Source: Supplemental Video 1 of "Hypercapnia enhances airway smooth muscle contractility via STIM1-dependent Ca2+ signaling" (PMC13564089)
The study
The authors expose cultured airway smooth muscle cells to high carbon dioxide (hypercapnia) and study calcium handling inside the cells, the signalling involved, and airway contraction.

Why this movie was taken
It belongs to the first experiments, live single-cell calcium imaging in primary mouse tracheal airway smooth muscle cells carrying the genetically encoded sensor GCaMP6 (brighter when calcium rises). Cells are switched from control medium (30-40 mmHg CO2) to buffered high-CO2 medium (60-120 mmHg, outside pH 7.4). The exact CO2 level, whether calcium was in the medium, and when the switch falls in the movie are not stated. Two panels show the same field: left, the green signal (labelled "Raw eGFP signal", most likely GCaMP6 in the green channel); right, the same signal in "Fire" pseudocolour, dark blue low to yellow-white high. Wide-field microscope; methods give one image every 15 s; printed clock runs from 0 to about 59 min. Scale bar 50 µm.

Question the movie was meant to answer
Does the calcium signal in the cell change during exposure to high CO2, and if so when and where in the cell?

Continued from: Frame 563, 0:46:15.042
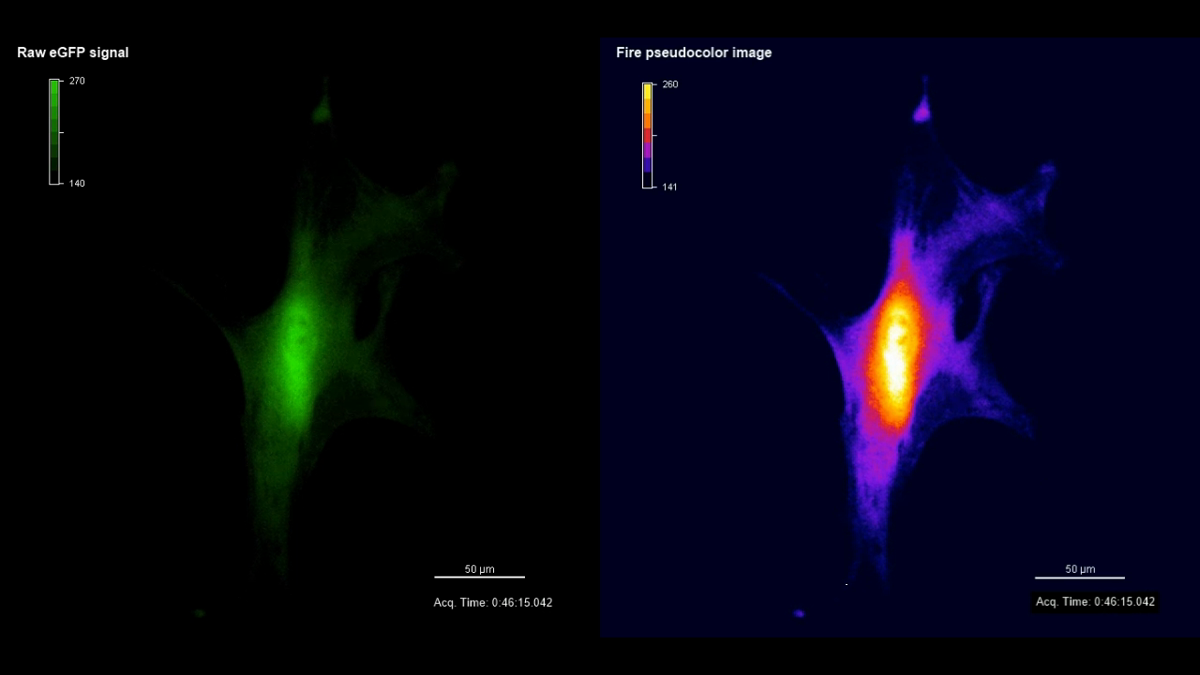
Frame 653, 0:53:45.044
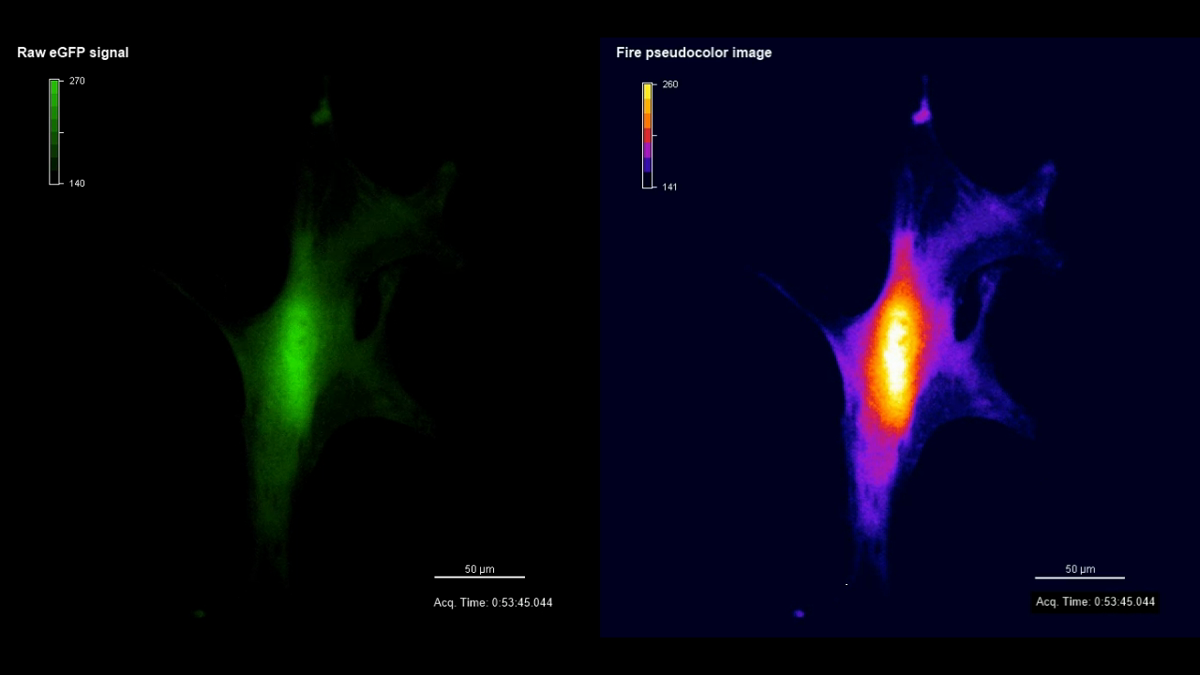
The cell's GCaMP6 gain moves outward: the centre is nearly level while the process roots and the lower process go on brightening. The nucleus gains only about 3% and the perinuclear peak none, close to the display limit. The base of the thin upper process gains roughly a sixth, more than the base of the lower process, and the narrow part of the lower process gains about a quarter. The side and broad upper processes rise by several per cent. No front or pulse appears in the sampled images, and nothing has returned toward baseline after almost 54 minutes.

A near-level nucleus suggests that any shared calcium rise is close to a new balance, since nuclear calcium follows the cytosol through nuclear pores. The continuing gain in particular processes then more likely reflects local thickening or arrival of cytoplasm and sensor than calcium confined there for many minutes.

The processes keep their reach, so shortening is still absent. A modest, lasting calcium rise could matter without it: earlier work in airway smooth muscle linked high CO2 to calcium-dependent calpain and caspase-7 signalling that raises RhoA and contractility (PMC7898145). This movie does not test that pathway.

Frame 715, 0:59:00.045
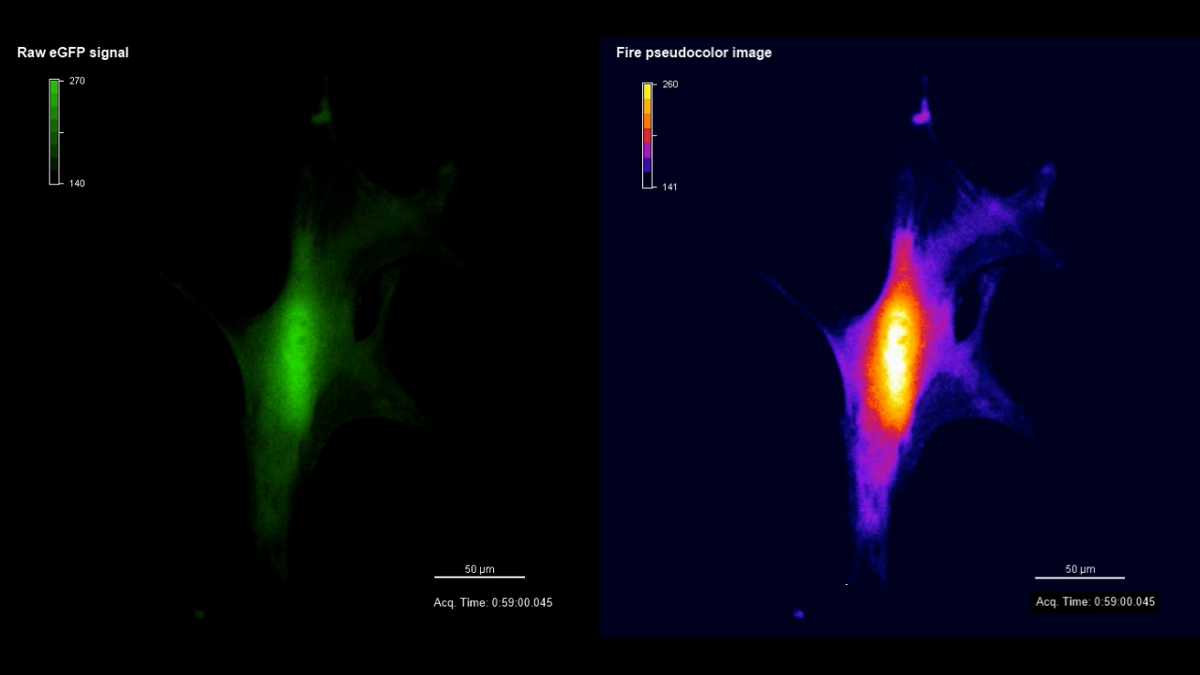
The cell ends the recording holding its raised GCaMP6 signal. Nucleus and perinuclear peak vary no more than from image to image, and the side and broad upper processes fade by a few per cent. Only the narrow lower process, by about an eighth, and the base of the thin upper process, by about a twentieth, still brighten. No front or pulse appears.

If calcium is responsible, entry and store leak are probably now nearly matched by SERCA and plasma membrane pumping at a higher set-point, though the display limit could hide a small central rise. The remaining local gains, set against slight fading elsewhere, look more like cytoplasm filling these two processes than calcium. The nucleoli can still be seen in the raw signal and the cell edge stays nearly as crisp, so a large loss of focus is unlikely.

Over the hour the cell shows an abrupt shared dip, a recovery in about ten minutes, then a slow gain that involves every region and is proportionally largest at the process roots and in the lower process, without visible shortening. That fits a lasting calcium rise under high CO2, but sensor build-up, thickening or illumination drift could contribute, and without the switch time or a control cell the movie alone cannot assign it to CO2.

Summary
Airway smooth muscle keeps cytosolic calcium low by pumping it into the sarcoplasmic reticulum and out of the cell. A rise activates myosin through calmodulin. This mouse tracheal cell held its GCaMP6 signal very steady until 2:15. From 2:30 it dimmed everywhere at once, reaching a low at about 4:15 to 4:30 with the nucleus about a quarter below its start. The signal then recovered, was still incomplete at 9:45, and regained its starting level at about 14 to 15 minutes. It kept rising through the whole cell, with a short stall near 22 minutes and a pause from about 29 to 34 minutes. Around 35 to 37 minutes the outer processes faded slightly while the centre gained, then they recovered. After about 41 minutes the gain quickened, most of all at the process roots and in the lower process. The centre was nearly level from about 50 minutes, and most of the cell by 54.

No front or pulse appeared, though events shorter than the 15 s interval could be missed. If calcium drove the rise, entry or store leak probably exceeded pumping until a higher balance was reached. The processes kept their reach, so the cell showed no clear shortening.

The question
Yes for the signal, only partly for calcium. GCaMP6 dips across the whole cell between 2:30 and about 4:30, recovers over about ten minutes, then climbs to a level that is still high at 59:00. By 23:45 the whole cell is about 15% above its start, and by about 54 minutes about 50%, measured above the floor of the display. The absolute gain is largest in and beside the nucleus because most sensor signal is there. In proportion, the gain is shared by nucleus and processes until about 30 minutes. It is later greatest at the base of the thin upper process and in the narrow lower process, which more than double.

This fits a lasting calcium rise but does not prove one. Acid quenching could explain the dip and its recovery, and thickening, sensor accumulation or illumination drift could add to the rise. Nuclear detail stayed sharp through the dip, so defocus is a poor explanation there. Without the switch time or a control cell, the change cannot be assigned to CO2.

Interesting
1. The abrupt cell-wide dip after a flat baseline, with recovery in about ten minutes, could be CO2 acidifying the cytosol, followed by pH regulation. It would then place the switch near 2:15 to 2:30. My confidence is moderate at best, because a calcium fall or a disturbance from changing the medium would look similar. Test: image a spectrally separate pH sensor with GCaMP6, mark the switch, and block sodium-proton exchange or bicarbonate transport.

2. After about 35 minutes the base of the thin upper process and the narrow lower process gain far more in proportion than the nucleus. I am confident of the pattern but not of its cause. Calcium should even out within seconds, so local thickening or flow of cytoplasm is more likely than local calcium. Test: co-express a calcium-insensitive volume marker or use a ratiometric sensor, and inhibit myosin.

3. A small body near the tip of the thin upper process more than doubles its signal and changes shape, from compact at 0:00 to broader by 59:00. It might be cytoplasm collecting at an adhesion or along a retraction fibre, perhaps under weak tension. My confidence is low. Test: label membrane and paxillin, measure traction forces, and inhibit myosin.

